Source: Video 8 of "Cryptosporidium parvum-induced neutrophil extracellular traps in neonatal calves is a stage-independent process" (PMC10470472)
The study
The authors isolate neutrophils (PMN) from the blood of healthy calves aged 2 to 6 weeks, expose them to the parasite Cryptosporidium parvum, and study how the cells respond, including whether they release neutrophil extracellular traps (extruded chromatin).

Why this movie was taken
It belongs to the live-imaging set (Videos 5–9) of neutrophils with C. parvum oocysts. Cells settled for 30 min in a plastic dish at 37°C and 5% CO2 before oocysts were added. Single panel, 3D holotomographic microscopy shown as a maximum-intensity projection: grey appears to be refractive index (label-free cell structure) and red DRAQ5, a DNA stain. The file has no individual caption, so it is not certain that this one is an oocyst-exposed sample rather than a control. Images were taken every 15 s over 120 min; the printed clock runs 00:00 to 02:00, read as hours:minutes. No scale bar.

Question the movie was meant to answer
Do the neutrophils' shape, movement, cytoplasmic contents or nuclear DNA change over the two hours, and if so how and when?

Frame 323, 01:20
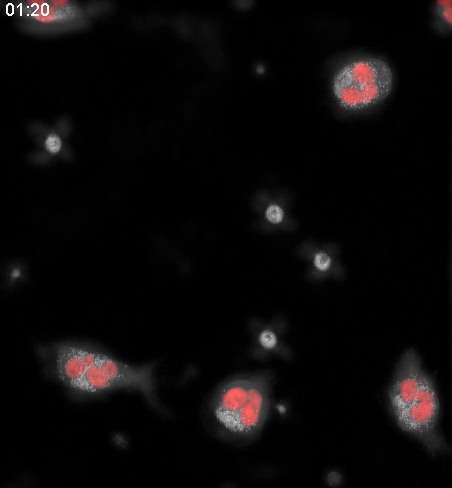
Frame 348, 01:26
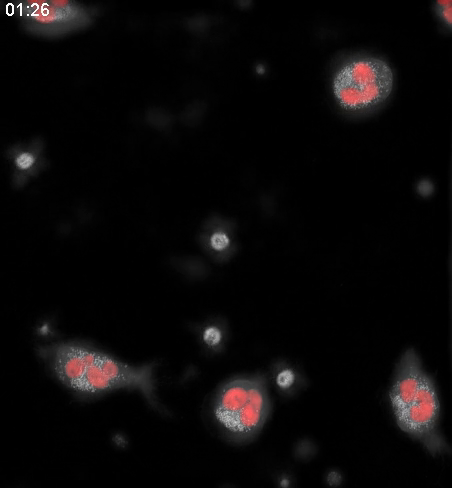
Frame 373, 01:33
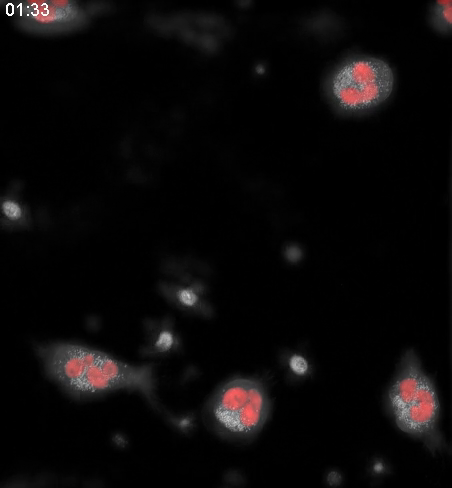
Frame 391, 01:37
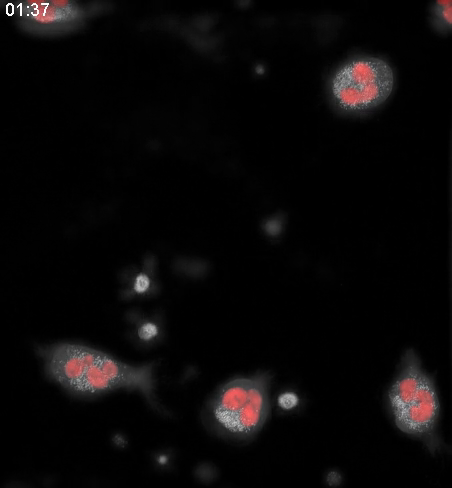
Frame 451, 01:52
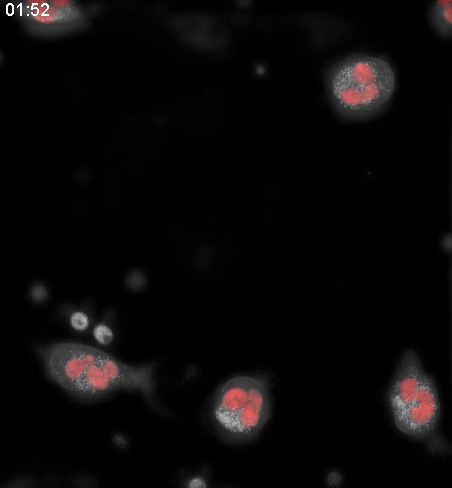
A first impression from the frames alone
Smooth granule-free domes grow in all four neutrophils over the same period, whatever each cell has met. Smooth, curved, granule-poor domes become clear from about 01:20-01:26 in cells with different encounter histories: the lower-middle and left cells had repeated close visitors, while the lower-right cell met few. No cup or binding comes first. The shared timing points to a field-wide cause such as a soluble factor, osmotic drift, light dose or ageing, rather than contact with a particle. The domes stay smooth and last more than 30 min, whereas ordinary blebs usually retract within minutes. They could be an early stage of cortex loosening with the chromatin still lobed, but that is inference.

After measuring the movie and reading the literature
Stalled neutrophils slowly bulge granule-poor domes
In one dish with Cryptosporidium, four of four measured calf neutrophils stopped churning by about 35 minutes and then, starting at different times between roughly 50 and 80 minutes, each slowly pushed out a smooth granule-poor bulge that was still growing when filming ended; the cause is untested.

No test of cause was possible: the files hold no oocyst-free time-lapse, no membrane or actin marker and no 3D series over time. What follows is four cells in one field.

The domes are real. In four of four fully visible neutrophils a smooth, granule-poor lobe with a curved rim grows during the second hour and is still growing at the last frame. The rim advances about 4 to 6.5 pixels in its fastest sectors. Stuck specks keep their position and brightness from 30 to 110 minutes, so drift, focus and display scaling are poor explanations.

The timing in the first reading needs correcting. Fitted onsets are about 53 minutes (lower right), 65 (lower middle), 67 (upper) and 79 (left), and the first and last are clearly separate; a second trace agrees within 7 minutes. Growth shares a broad period, not a moment.

The order of events is informative. Cytoplasmic texture churns at first, then becomes almost fixed by 35 minutes in all four cells and stays so. Domes therefore rise from stalled cells. This order is clear in three; the lower-right edge was already creeping between 30 and 40 minutes.

Several measurements limit the interpretation. Summed projected signal is nearly flat, and the lower-right cell gains no total area while it bulges on one side and retracts on another, which fits redistribution rather than swelling. Two domes grow paler, two brighter. The upper cell expands partly all round. Thresholded nuclear area rises 16 to 24% before falling slightly; lobes never fuse, but nuclear change is not excluded. Particle proximity matches dome timing poorly in the upper and left cells, yet every cell had some close particles before onset and the lower-middle cell had them around onset. A field-wide cause is plausible, not shown.

My best reading, at 45%, is sustained blebbing in stressed, immobilised cells; redistribution and early NETosis follow. Light every 15 seconds, DRAQ5, medium and ageing are confounded with the parasite.

There is no independent repeat: Video 9 is a crop, Video 7 a rendering of this field, and Videos 5 and 6 show the control at one unstated time. The paper's Figure 2 prints these domes, labelled as oocyst-exposed, without comment; its text mentions granule mobilisation and crawling. The nearest paper opened describes protrusions towards the parasite in bovine cells. New here are only the dome's time course and its sequence after arrest; blebbing of stressed or dying cells is ordinary.

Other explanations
1) Redistribution of clear cytoplasm and central gathering of granules without net swelling: 25%. For: near-constant summed signal in L and M; R gains a lobe while retracting elsewhere with no total area gain. Against: L and U gain 21% area.
2) Early NETosis from parasite factors: 20%. For: the paper reports NETs at 180 min; thresholded nuclear area rises 16-24%. Against: lobes do not fuse, late nuclear area falls slightly, no control time-lapse.
3) Local oocyst proximity: 5%. My crude, unvalidated count of frames with a compact particle within 20 px (before 55 / 55-80 / after 80 min): L 7/0/13, M 6/11/15, U 22/1/0, R 19/11/1. For: every cell had some close frames before its onset, and M had 11 around its onset. Against: U had almost none from 55 min on, and L none in the 25 min before 80 min. Proximity is not contact, and contact is not excluded.
4) Activation swelling (PMC11219036, abstract only): under 5%; these cells are stationary.
5) Pure projection or display artefact: under 5%; outer edges advance over darker pixels and stuck specks are stable. A thin dome hidden earlier cannot be excluded.

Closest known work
Nearest opened: PMC8945010 (passages), same group and microscope, bovine PMN with C. parvum, membrane protrusions towards the parasite during NETosis. Same: protrusions in exposed bovine PMN. Left as new: the slow granule-poor dome after arrest, with onsets timed in 4 cells, not visibly aimed at a particle.
PMC10642000 (passages): ovine PMN with fluke antigen; degranulation from 30 min and high-index signal near the nucleus from 4 h; no domes in the passages read.
PMC10418979 (passages): activated neutrophils spread, then nuclei fuse and diameter rises 6-12% from 60 min; lobes do not fuse here.
PMC5423591 (passages): spontaneous death of control neutrophils seen after three hours of imaging.
PMC10486724 (only a reference list returned) and PMC13064307 (hyaline actin-rich front in motile Dictyostelium) are distant.
Abstract openings only: PMC11219036, PMC10051944 and PMC6138659, PMC7817837, PMC3513597.

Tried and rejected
First kymograph lines missed the domes, redrawn in a check. Outermost-gradient tracking jumped between dome and faint lamella, replaced by fixed-threshold sectors; those sectors were picked as the fastest-growing, which favours gain. First speck coordinates were wrong, corrected in a check. Smooth-area metric fails for R. Contact count unvalidated. Rejected: common onset at 80-86 min; a claim that contact plays no part; a claim that nuclei show no change; a claim that all domes dilute.

